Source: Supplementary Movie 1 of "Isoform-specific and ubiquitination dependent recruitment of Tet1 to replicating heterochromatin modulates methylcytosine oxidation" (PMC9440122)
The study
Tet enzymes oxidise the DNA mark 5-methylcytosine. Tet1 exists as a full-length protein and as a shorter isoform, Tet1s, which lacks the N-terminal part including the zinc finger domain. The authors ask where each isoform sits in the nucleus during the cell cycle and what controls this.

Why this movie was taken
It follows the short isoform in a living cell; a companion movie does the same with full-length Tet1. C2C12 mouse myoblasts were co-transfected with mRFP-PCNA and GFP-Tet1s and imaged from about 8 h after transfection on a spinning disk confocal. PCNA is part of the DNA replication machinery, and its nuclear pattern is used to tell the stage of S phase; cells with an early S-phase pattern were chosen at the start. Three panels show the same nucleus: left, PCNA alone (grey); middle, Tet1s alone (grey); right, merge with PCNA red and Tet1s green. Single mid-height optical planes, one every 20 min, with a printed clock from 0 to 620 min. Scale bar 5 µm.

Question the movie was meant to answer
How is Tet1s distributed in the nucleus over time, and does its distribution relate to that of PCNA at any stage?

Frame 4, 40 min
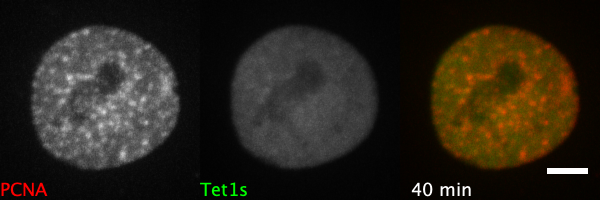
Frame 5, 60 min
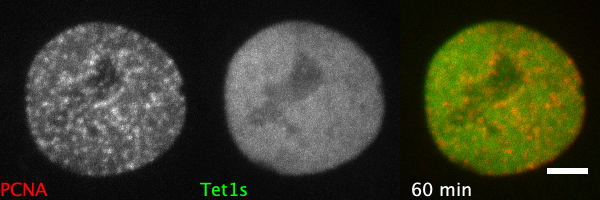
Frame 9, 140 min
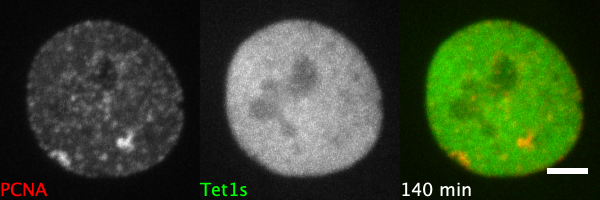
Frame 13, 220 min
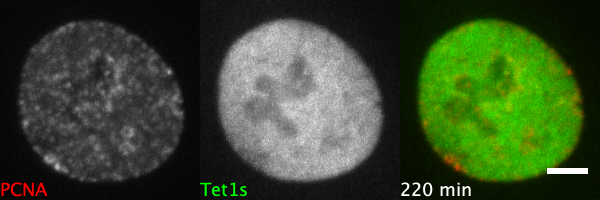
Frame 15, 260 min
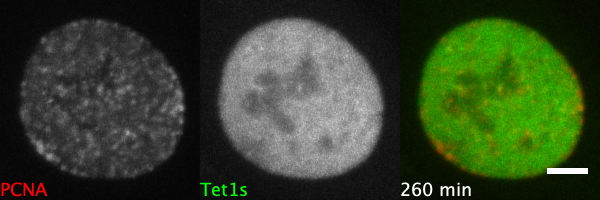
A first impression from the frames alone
Two whole territories replicate almost together in the first half of S phase without recruiting Tet1s. The frames show PCNA brightening in both territories between 100 and 120 min. The interior one disperses by about 200 min and the edge one trails longer. At the interior patch Tet1s is level with its surroundings although PCNA is about 2.5 times higher, and at the edge patch Tet1s is slightly lower. Known work in C2C12 describes synchronous replication of the inactive X chromosomes in the first half of S phase, so two inactive Xs are the likely identity (inference). If so, dense forks in compact, H3K27me3-type heterochromatin do not recruit Tet1s, while forks in pericentromeric heterochromatin do. This is a within-cell control that separates fork density from chromatin type.

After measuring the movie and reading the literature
Likely inactive X chromosomes replicate without attracting Tet1s
In one mouse muscle-precursor cell, two large chromosome patches, probably its two inactive X chromosomes, were copied together without visibly drawing in the short Tet1 enzyme, which later gathered at most other large sites of copying.

Three tests are missing: an Xist or H3K27me3 label, more Tet1s cells, and a comparison of the inactive X with chromocenters at one S-phase stage. None can be made from these files, so identity and cause below are inference.

What is seen: two compact chromatin blocks load PCNA almost together before the chromocenters replicate, one in the interior and one at the nuclear edge. They are large at 120-200 min and the edge block trails to about 240 min. A pair appears in 2 of 2 cells filmed. In the one cell carrying Tet1s, 2 of 2 blocks show no detectable Tet1s enrichment. At the interior block PCNA averages 2.5 times background and Tet1s 1.02, with 0 of 5 frames above random placements. The edge block is level until 160 min once rim fall-off is corrected, then lower, but its null has few placements.

The measure can find recruitment: at 400-480 min, 43 of 55 focus-frames are enriched (mean 1.29), and 12 of 20 at matched PCNA contrast (mean 1.19). The first positive foci, at 300-360 min, average 1.24. A fixed window at the interior site gives a Tet1s-on-PCNA slope near zero at 120-180 min and about 0.16 at 400-460 min.

Measurements against a sharp contrast: 8 of 20 matched late focus-frames are not clearly enriched; end-S foci at 500-520 min mostly lack Tet1s, though they lie by nucleoli; interior Tet1s reached 1.09 in one frame; a weaker third PCNA cluster exists. The difference is one of averages, in one cell.

The likely identity is the two inactive X chromosomes. The same laboratory reports two in about 95% of scored C2C12 cells and a synchronous mid-S PCNA pattern of about 80 min.

High local PCNA is therefore not sufficient for Tet1s recruitment in this cell. That chromatin type is the cause is untested: the blocks replicate hours earlier than most chromocenters, and the paper shows stage matters, since tethering Uhrf1 to pericentric DNA did not start Tet1 catalytic-domain recruitment before late S.

The paper already says Tet1s accumulates only in late S, not at early foci, and probably independently of PCNA. Fig. 2A skips the patch interval; a 'mid S' panel in Supp Fig. 6C shows compact edge PCNA with even Tet1s, uncommented. Human inactive X was already found poor in 5hmC. What remains new is a measured, unremarked case of the paper's own rule.

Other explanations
1. S-phase stage rather than chromatin type: about as likely; both could act. For: Uhrf1 tethering to pericentric DNA does not start Tet1-CD recruitment before late S (Fig. 5G); VprBP nuclear/cytoplasmic ratio rises slightly towards late S. Against a pure stage rule: at 300 min one right-edge focus has Tet1s 1.25 (PCNA 2.67) while the lower-left edge site has 0.87 (PCNA 2.27), but that is one pair with uncertain identity, and the second site later looks like a chromocenter.
2. Not Xi, but clustered mid-S perinuclear or autosomal domains: about 15%. Needs labelling.
3. Sensitivity: a weak enrichment (under about 10%) is missed. Not excluded. An enrichment like the PCNA-matched late mean (1.19) sustained over the five frames is unlikely for the interior patch (mean 1.016); the edge test is weaker.
4. Rim geometry explains the edge deficit: supported at 120-160 min; does not explain the interior patch.
5. Dense chromatin excludes Tet1s and masks weak binding: not excluded, no DNA channel. Tet1s-poor spots near both sites at 200-260 min may be post-replication Xi or a chromocenter moving into the plane.
6. Tet1s simply does not follow PCNA at many foci of any kind: partly true; 8 of 20 PCNA-matched late focus-frames and most end-S foci also lack clear enrichment. The contrast is therefore one of averages.

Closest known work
PMC9440122 (source, opened): same movie; late-S-only, PCNA-independent recruitment of Tet1s. Does not name or measure these patches.
PMC11514477 (nearest for the PCNA half; opened, passages): same laboratory, C2C12, mRFP-PCNA, 20 min frames; two Xi, H3K27me3-verified, synchronous mid-S pattern of about 80 min. No Tet1s in the passages read.
PMC3524505 (opened, passages): 5hmC lacking on human Xi and on H3K9me3 heterochromatin; suggests Tet enzymes are excluded from inactive chromatin. Metaphase 5hmC, not live Tet1s.
Casas-Delucchi 2011 (cited in both; not found by search, not opened).
PMC7060239 (not opened, search abstract only): UHRF1 uses PAF15 mainly in early S and histone H3 in late S, a possible stage-dependent mechanism.
Left as new: only the measured lack of Tet1s at the probable Xi in one cell.

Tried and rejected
Tested and not supported: Tet1s too dim in mid S; an insensitive measure (nulls and late control), within the limits given; PCNA saturation; red-to-green bleed-through (no clear green rise at the brightest early red patches). Not used as evidence: whole-nucleus early-S PCNA/Tet1s correlation (r 0.2-0.5), which shared nucleolar exclusion could produce but which could also hide weak association; the interior window itself had slope 0.17 at 80 min, before the patch, and only about 0 during it. Revised: early 'slightly lower' Tet1s at the edge patch is mostly rim fall-off. Dropped: the claim that this is a clean control separating fork density from chromatin type.

